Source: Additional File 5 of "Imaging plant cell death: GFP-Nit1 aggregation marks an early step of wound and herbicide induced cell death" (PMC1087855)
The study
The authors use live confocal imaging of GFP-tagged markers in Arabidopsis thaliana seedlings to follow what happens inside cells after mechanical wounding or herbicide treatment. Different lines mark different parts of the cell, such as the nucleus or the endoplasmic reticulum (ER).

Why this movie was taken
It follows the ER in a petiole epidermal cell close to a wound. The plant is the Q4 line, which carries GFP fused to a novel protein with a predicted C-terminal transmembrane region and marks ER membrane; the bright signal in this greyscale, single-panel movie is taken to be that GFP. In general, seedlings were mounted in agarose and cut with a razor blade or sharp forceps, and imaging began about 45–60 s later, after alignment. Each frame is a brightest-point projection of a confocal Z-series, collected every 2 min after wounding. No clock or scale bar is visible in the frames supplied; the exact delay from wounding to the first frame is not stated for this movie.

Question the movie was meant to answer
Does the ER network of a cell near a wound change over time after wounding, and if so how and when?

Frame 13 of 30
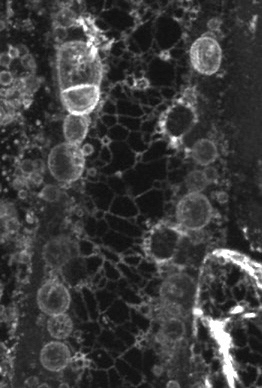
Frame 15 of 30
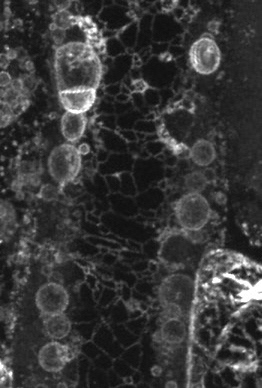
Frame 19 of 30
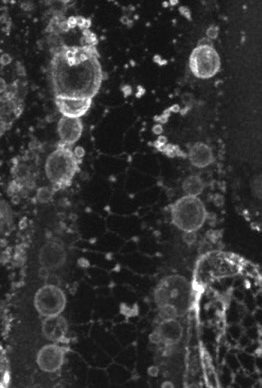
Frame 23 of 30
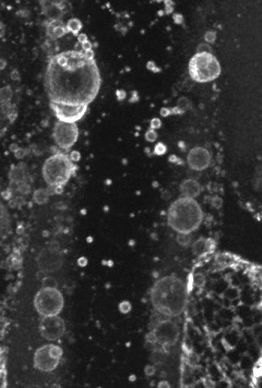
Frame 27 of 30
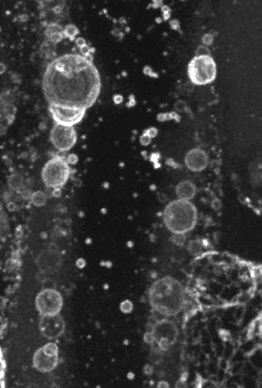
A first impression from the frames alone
Collapse is selective: every finely reticulated ER domain vesiculates almost together, while smooth spheres survive. Seen: around frames 17-19 the rim of the upper ER-free space, the reticulated collar at the top of the chain of compartments, the small reticular hubs and the thin net all turn into rings or beads. The large smooth spheres hardly change. Inference: the trigger may act on highly curved, junction-rich membrane, for example through reticulons or fusion GTPases, and not on ER membrane in general. The spheres may already lack that machinery or be disconnected from the net.

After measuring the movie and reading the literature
Net-like ER breaks up; rounded ER stays
In one dying plant cell next to a wound, the lacy parts of the endoplasmic reticulum broke into beads and small rings within about 10 minutes, while six out of six followed smooth round compartments persisted; why they were spared is untested.

In this single wounded petiole cell the ER breaks up selectively, but less tidily than the first reader said. All three thin-net regions lose half or more of their measured tubule length between frames 16 and 22, while the blob share of the signal doubles or triples. Half-loss falls at frames 17.2-18.8 in seven of eight bands. Of seven denser reticulated structures followed by eye, five turn into beads, rings or buds in about the same window. One small hub had condensed earlier and the lower rim dispersed or left focus before the collapse, so 'every' fails. Six of six tracked spheres persist, changing diameter by 0 to -7% over those frames, although they shrink and brighten gradually throughout. The lower-right neighbour keeps a moving network, so a general focus or bleaching artefact is unlikely.

The order among domains is uncertain. By eye the upper rim beads at frame 17, before the thin net is lost. A connectivity measure puts the lasting break of the rim at frames 20-21 and the hub split at 18-19. I therefore claim only that conversion happens within the same 12 minutes.

The proposed cause is untested. Nothing here reports reticulons or fusion GTPases, and final beads did not lie nearer former junctions than random net points. The simpler reading is that the spheres are ER bubbles and nuclear-envelope lobes that had already swollen, whereas the mesh had not. The paper says bubbles formed first and the remaining tubules degenerated later. One patch condenses into a smooth ring and one mesh cap becomes buds on a sphere. The large upper-left compartment resembles the lobed nuclei of Fig. 4, which hold an ER-lumen marker. Against this reading, only two of five spheres became measurably rounder before the collapse, and one stayed uneven through it and still survived. I put it at about 60%. Whether spheres were still joined to the net cannot be decided without bleaching.

There is no second movie of wounded ER. Under chloroxynil, the same marker shows fusiform bodies rounding while the net stays recognisable.

Fig. 5 shows this very cell and interval, with beaded rim, hubs and surviving spheres; Fig. 10 draws lobes outlasting the net. An independent plant paper reports ER vesiculation sparing the nuclear envelope at cell death. What is left as new is a domain-by-domain description of one cell: real, but mainly already shown.

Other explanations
1. Curvature- or junction-specific machinery (reticulon/RHD3; the first reader's view). FOR: reticulon fission opposed by atlastin fragments ER in flies and COS-7 cells; sparing of a sphere that is not fully round fits it as well as the shape reading. AGAINST: nothing here reports that machinery. Beads were not nearer old junctions than random points on the net (33 beads; median 4.0 px against 2.3 at frame 17), a weak test because the net still moves. About 20%; untested.

2. Spheres disconnected from the net before collapse. FOR: they look isolated. AGAINST: mesh abuts one of them until collapse; contact is not continuity. Compatible with the best reading. About 12% as the main cause; untested.

3. Spheres are not ER (tonoplast, plastids). AGAINST: labelled by the ER-membrane marker, described as ER bubbles, one resembles a lobed nucleus. No second marker exists here. About 5%. The dark mesh-wrapped spaces may be plastids, which the paper says left the cortex (inferred).

4. Focus, bleaching or projection artefact. FOR: may explain the lower rim and the lowest net band. AGAINST: rings sharpen while tubules vanish, spheres brighten, the neighbour stays reticulate. About 3% for the whole effect.

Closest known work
Nearest: PMC1087855 (source, opened), the same cell and the same two-step account.
Nearest independent: PMC3438137 (opened): with DMP1 in tobacco, cells entering death show vesiculation of 'the entire ER network' 'except for the nuclear envelope'. Same selective pattern in a dying plant cell; the trigger differs (overexpression; senescence in Arabidopsis).
PMC2668765 (opened): rapid reversible ER fragmentation into stationary vesicles in neurons; passages read do not compare domains.
PMC6876568 (opened): reticulon-driven ER fission; mechanism only, not plants or wounding.
PMC11069511 (opened): hypotonic swelling makes giant and tiny ER vesicles, sizes depending on starting shape; mammalian cells.
PMC7238208 (opened): no match for the words searched.
Left as new: only the domain-by-domain description and sphere sizes in one cell.

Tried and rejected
Dense mesh leads the thin net: visual only; connectivity did not support it. All spheres round up before collapse: 2 of 5. Beads at old junctions: negative. Travelling wave: half-times 17.2-18.8 without order. Line/blob measure in rim and collar: rings count as lines. Connectivity for the thin net: too noisy at fixed thresholds, not used. Frame-to-frame correlation: rises for net, rim and most spheres, so marks arrest, not selectivity. Patch ring fit unstable after frame 25. First Hessian script failed.

